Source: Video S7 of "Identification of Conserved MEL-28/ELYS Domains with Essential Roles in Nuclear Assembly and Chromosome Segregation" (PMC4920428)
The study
The authors express full-length, truncated or mutated versions of MEL-28 fused to GFP in live C. elegans embryos and ask which parts of the protein govern its localization and function. MEL-28 is a nuclear pore protein also implicated in mitotic chromosome segregation.

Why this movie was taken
To compare two GFP fusions, both with the same five amino-acid substitutions in loop2 of the N-terminal β-propeller. Top row: full-length MEL-28 with mutated loop2. Bottom row: only residues 1-956 (β-propeller and α-helical domains), also with mutated loop2, expressed from a heat-shock promoter; this embryo also has untagged endogenous MEL-28 (not explicitly stated for the top embryo). Left panels: confocal GFP signal (white), showing where the fusion protein is. Right panels: apparently transmitted-light (DIC) views of the same embryos. There is no chromosome marker. Frames were taken every 6.6 s (top) and 4.6 s (bottom), for a stated 3 min; how the rows are aligned in time is not stated. No clock or scale bar.

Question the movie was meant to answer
Where is each fusion protein found in interphase and dividing cells, and does removing the C-terminal half make a difference?

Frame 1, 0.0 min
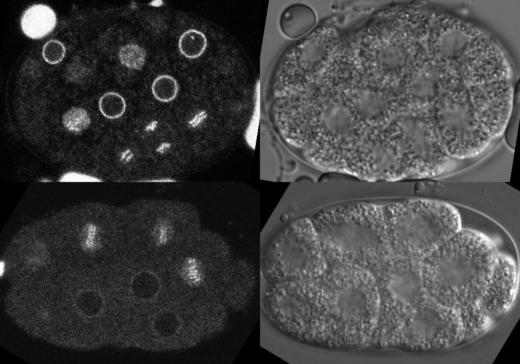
These are early C. elegans embryos, whose cells cycle rapidly and take apart much of the nuclear envelope at each mitosis. MEL-28/ELYS normally sits in nuclear pores during interphase, leaves them for kinetochores early in prophase [PMC10355831], and helps seed new pores on chromatin as daughter nuclei form. Worm chromosomes are holocentric, so kinetochores run along their length and a metaphase plate seen side-on carries two parallel lines, one facing each pole. The experiment asks whether MEL-28 with a mutated loop2 still makes this cycle, and whether residues 1-956 suffice without the C-terminal half.

Both embryos contain interphase and dividing cells. Full-length protein outlines interphase nuclei with sharp rims, roughly five to eight times the cytoplasmic signal. Two grainy discs are as wide as the largest rims, wider than most tangential cuts would be, so they are probably nuclei entering mitosis. Two plates show paired lines, as expected for kinetochores at metaphase; two short, roughly parallel bars nearby could be plates or anaphase sisters. The loop2 mutation therefore abolishes neither location.

The fragment also reaches mitotic chromosomes, with striped signal in three cells and a surrounding haze probably in the spindle region. Its interphase rims, however, are only about 1.3 to 1.5 times the cytoplasmic signal, and the nuclear interiors are darker. Loss of the C-terminal half may weaken pore association, although competition from endogenous MEL-28 or different expression could contribute.

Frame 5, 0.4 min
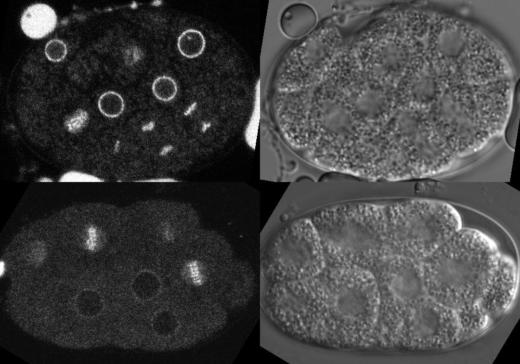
Several cells expressing the full-length protein are passing through mitosis, and the mutated MEL-28 travels with the chromosomes. The paired lines in two plates part into two bars within seconds, showing anaphase onset; one lower sister then fades, probably leaving the focal plane. Sister kinetochores are presumably being carried apart by the spindle, with MEL-28 still bound. The two short bars move about a fifth farther apart, which marks them as a pair of sisters already in anaphase. One grainy disc has contracted into bright streaks, consistent with chromosomes condensing and gathering toward a plate. The other dims to a faint streaky patch, probably partly out of focus. Interphase rims remain sharp.

In the fragment embryo, two plates persist and look slightly more compact, without separating, while the third dims, probably by leaving focus. A faint disc in the cell at one end slowly brightens. It is about as wide as the side-on plates are long and smaller than the interphase nuclei, so it may be a mitotic cell seen nearly down its spindle axis, although a nucleus just entering mitosis is possible. Interphase rims stay weak.

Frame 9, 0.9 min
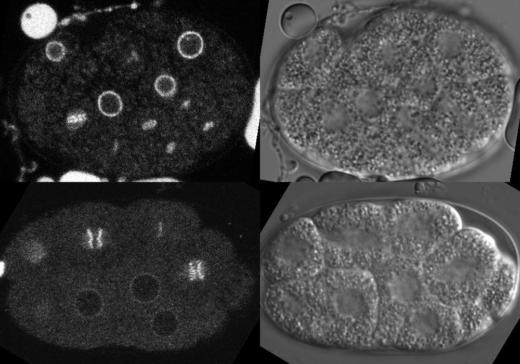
The cells expressing the fragment now enter anaphase, and residues 1-956 move poleward with the separating sisters. In the leading cell of the pair, the plate first sharpens into two parallel lines, then the gap opens within a few seconds; the second plate follows just behind. Each line stays bright as it moves, so the C-terminal half is not needed to remain on kinetochores or chromosomes through anaphase onset, although endogenous MEL-28 could help hold the fragment there. The third cell shows a thin, faint bar, probably chromosomes returning to focus. In the cell at the embryo's end the disc keeps brightening and gains a streak, more like a plate seen at an angle than a nucleus waiting to divide.

In the full-length embryo, the streaky mitotic nucleus has tightened into a narrower plate with paired lines, consistent with late congression. One anaphase pair moves farther apart, and one or two daughter masses become shorter and rounder, probably as chromatin compacts and new envelopes begin to form, though no rims are resolved yet. Two of the four interphase outlines narrow clearly and together, so the focal plane is drifting and some of the shortening may come from that.

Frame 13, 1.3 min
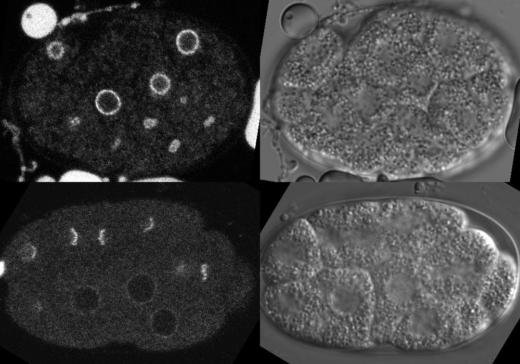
The fragment-expressing cells carry anaphase through, and residues 1-956 stay bound as the sisters travel poleward. In the leading cell the gap more than doubles, and each sister bows with its ends toward its pole, as expected when a holocentric kinetochore is pulled along its length. In the second cell the sisters part next; one blurs, probably leaving focus, while the other stays sharp and striped. The third cell's thin bar brightens, bends and shifts sideways, so it is probably one anaphase set with its partner out of plane. The disc at the embryo's end brightens sharply, almost vanishes, and returns as a thin partial ring. This coincides with its neighbours' anaphase, so its plate, seen obliquely, probably split, leaving one sister set in focus. A small new patch appears in the cell beside it, probably another dividing cell. The near-synchrony is typical of sister lineages. Interphase rims remain weak.

With full-length protein, the late-congressing plate dims and shrinks in view, probably drifting out of focus, as interphase outlines keep narrowing in step. Its separation is not resolved. Some daughter masses have grown slightly plumper with darker centres, hinting that MEL-28 is shifting to the chromatin surface, where pores reassemble; closed rims are not yet clear.

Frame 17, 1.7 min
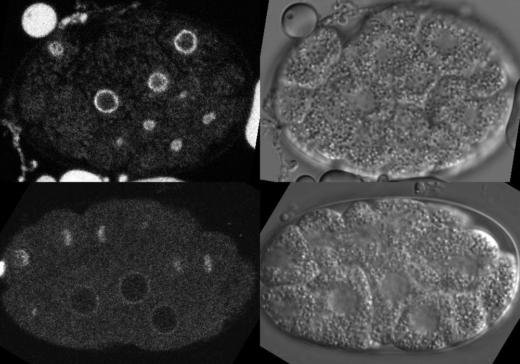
The fragment-expressing cells finish separating their chromosomes and move into cytokinesis. In the leading cell the sisters travel a little farther apart, and a notch deepens in the cell surface between them. It is probably the cleavage furrow, positioned by the anaphase spindle. The sister sets lose their crisp stripes and become thicker and straighter, consistent with chromatin clustering, though slight defocus could add to this. Residues 1-956 remain on them, so late-anaphase association does not need the C-terminal half. The second cell's sisters also part further, while the third's bar fades out of focus. At the embryo's end the partial ring fills into a streaky cluster, probably a sister set seen obliquely as its chromatin gathers. In the cell beside it a short, bright bar sharpens, which is probably one anaphase set of a fifth dividing cell.

In the full-length embryo, the small nucleus near the edge shrinks from a ring to a filled spot and other rims turn beaded. All these outlines have been narrowing together since about 0.5 min, so the focal plane is probably slipping toward the nuclear caps, where pores are seen face-on; this is not evidence of mitotic entry. Daughter masses round up, still without clear rims, as nearby cell boundaries sharpen.

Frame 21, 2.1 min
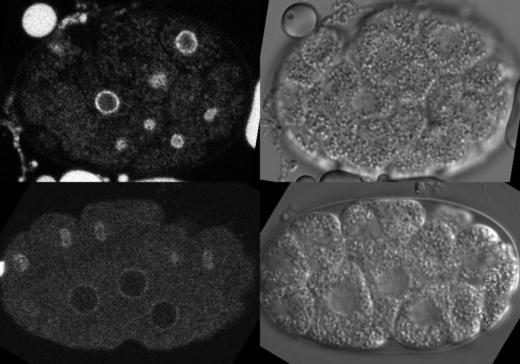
Daughter cells in both embryos are rebuilding nuclei, and both MEL-28 versions take part. In the fragment embryo, the sister sets in the leading cell and one in the second cell broaden into dim, hollowing ovals. Residues 1-956 therefore probably shift to the chromatin surface as envelopes reassemble and chromatin loosens, although the C-terminal half is missing; endogenous MEL-28 may assist. Furrows deepen and new boundaries appear between the sisters as cytokinesis proceeds. The cluster at the embryo's end spreads a little and dims, as the other daughter sets do, so it is probably also leaving mitosis. The bright bar in the cell beside it fades, probably out of focus, and interphase rims stay weak.

With full-length protein, one daughter mass now has a small rim around a centre about a fifth dimmer, which modestly supports the earlier hint of pore reassembly. The small nucleus near the edge turns to haze, and the mid-embryo nucleus goes from a beaded ring to a filled patch. The two largest rims narrow at the same time but stay closed, so the focal plane is probably leaving the smaller nuclei rather than their envelopes breaking down.

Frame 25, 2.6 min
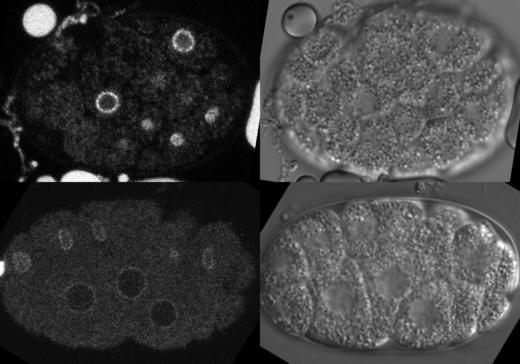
Daughter nuclei in the fragment embryo are now clearly re-forming, and residues 1-956 settle at their edges. The leading cell's two sister sets and one in the second cell open further into ovals with darker centres, as expected when envelopes enclose decondensing chromatin. The boundary between the leading cell's daughters is now continuous, and granule-poor patches appear around their new nuclei. The clearest young outline stands more than twice as far above the cytoplasm as the rims of the large interphase nuclei nearby. The fragment may therefore join early assembly well but be retained poorly, or become diluted as nuclei grow, perhaps in competition with endogenous MEL-28. The cluster at the embryo's end also becomes an outlined oval, as expected if it is another daughter set rebuilding its nucleus.

In the full-length embryo, the mid-embryo patch fades to haze, and one daughter mass nearly disappears. The two largest rims stay closed but are about a fifth to a third narrower than at the start, so focal drift is the likely cause of both losses. The small daughter rim seen at 2.1 min now looks mottled, so it is weak evidence for pore reassembly.

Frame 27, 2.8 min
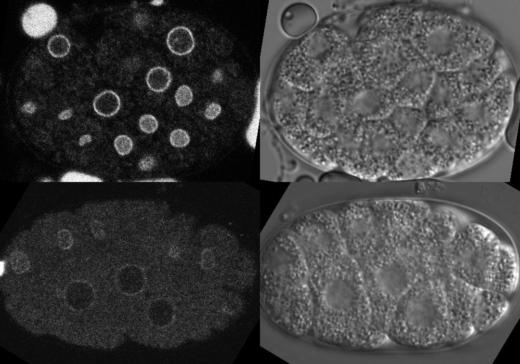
Full-length MEL-28 with mutated loop2 now lies at the rims of newly formed daughter nuclei. Refocusing through the top embryo, evident because its transmitted-light view changes too, reveals several small, round nuclei where daughter masses lay; the rims may therefore have formed before they became visible. They have closed outlines but also mottled interior signal, more than twice that of a mature nucleus of only slightly larger size in the same plane. Envelope above or below the plane is thus unlikely to explain it, and some MEL-28 probably remains on decondensing chromatin while pores reassemble. Other work in worm embryos finds that MEL-28 leaves chromatin as it decondenses with the start of replication [PMC4521082]. Smaller irregular bodies nearby may be less advanced daughter sets.

Sharp rims also reappear at the mid-embryo nucleus and the small nucleus near the edge, close to their original diameters. These interphase nuclei had stayed intact and merely left focus.

In the fragment embryo, residues 1-956 still outline young daughter nuclei, one now rounder, while large interphase rims remain weak. Thus the contrast persists: full-length protein strongly marks mature envelopes, and the fragment marks them poorly, with expression level and endogenous competition still unresolved.

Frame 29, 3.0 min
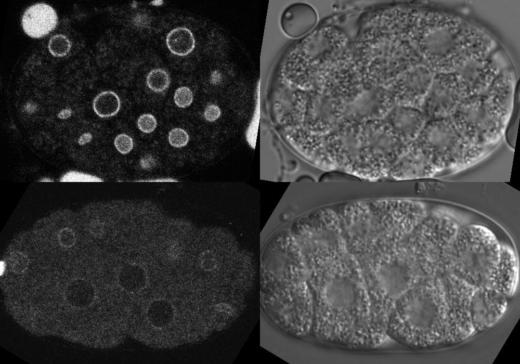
The daughter nuclei keep maturing, rounding up as their envelopes close around loosening chromatin. In the fragment embryo, two oval outlines become nearly circular rings with dark interiors, so residues 1-956 stay at the young nuclear edge through this stage. A curved, partly doubled outline brightens in a small cell at the embryo's end, where a granule-poor patch also becomes clearer. It is probably another re-forming nucleus, though a shift in focus could have revealed it. The large interphase nuclei remain dark inside, with rims barely above the cytoplasm.

With full-length protein, a lobed daughter mass rounds into a small nucleus, and its neighbours keep closed rims around mottled interiors, suggesting that some MEL-28 is still on chromatin. Two tiny bodies do not round up. They flank the place where the late-congressing plate was last seen, at about the spacing of the other sister pairs, so they are probably its daughter sets, younger than their neighbours.

Neither the loop2 mutation nor loss of the C-terminal half prevents the mitotic cycle of localization; the clearest difference is weak marking of mature envelopes by the fragment, with expression level and endogenous competition unresolved.

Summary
Dividing embryonic cells move MEL-28 between nuclear pores, mitotic chromosomes and re-forming envelopes. With full-length, loop2-mutated protein, sharp interphase rims coexisted at 0.0 min with paired lines on two plates, two grainy nuclei probably entering mitosis, and one probable anaphase pair. Both plates separated by 0.4 min. A grainy nucleus had become a plate by 0.9 min. Two small bodies flank that site at 3.0 min and are probably its separated sisters. By 1.7 min the older daughter masses were rounding, and refocusing at 2.7-2.8 min showed closed young rims. Between about 0.5 and 2.6 min all four interphase outlines narrowed together and some vanished, then returned near full size, so those changes were focal drift rather than envelope breakdown.

Residues 1-956 marked plates at 0.0 min, travelled with sisters from about 0.9 min, and stayed on them as furrows deepened at 1.7 min. Probably five cells divided nearly together, one of them seen obliquely. The fragment outlined opening daughter nuclei at 2.1-2.6 min and round ones by 3.0 min. Three large interphase nuclei nearby stayed in focus and kept faint rims throughout.

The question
The movie answers partly. In dividing cells, both fusions occupy chromosomes in a kinetochore-like pattern (0.0 and 0.9 min), stay with anaphase sisters, and mark daughter nuclear edges (2.6-3.0 min). The C-terminal half is therefore not required for these locations, at least with endogenous MEL-28 present. In interphase, full-length rims are roughly five to eight times the cytoplasmic signal, whereas the fragment's are about 1.3 to 1.5 times (0.0 min). Removing the C-terminal half may thus weaken pore association, but expression level and endogenous competition differ or are unknown. Without unmutated controls here, the effect of loop2 cannot be measured. Localization also does not show whether either protein functions.

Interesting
1. The fragment stands more than twice as far above cytoplasm at newly formed envelopes as at mature ones (2.6 min), whereas full-length rims are about equally bright at both (3.0 min). It may load during pore assembly but be retained poorly. Dilution also matters, because in the paper's wild-type GFP::MEL-28 movie (S9) rims dim by about half as the first nuclei grow. The contrast is clear, its cause uncertain. Total rim signal could be followed through one cycle in z-stacks, with and without endogenous MEL-28, alongside FRAP.

2. Large interphase nuclei are darker inside than the cytoplasm in the fragment embryo, at just over half its signal, at every time shown. The fragment may lack nuclear import or chromatin-retention sequences. The exclusion is clear, the explanation a guess. Adding a nuclear localization signal or chromatin-binding region would test it.

3. Young full-length nuclei carry mottled interior signal more than twice that of a mature nucleus of nearly their size, while the clearest young fragment nuclei have fallen to cytoplasmic level inside (3.0 min). The full-length nuclei are the older of the two, counted from anaphase, so age does not explain it. The C-terminal half may hold MEL-28 on decondensing chromatin, which MEL-28 normally leaves as replication starts [PMC4521082]; wild-type fusion also shows mottled young nuclei (S9). Confidence is moderate, since expression differs and there is one embryo of each. Stage-matched z-stacks with a histone marker and equal expression would test it.

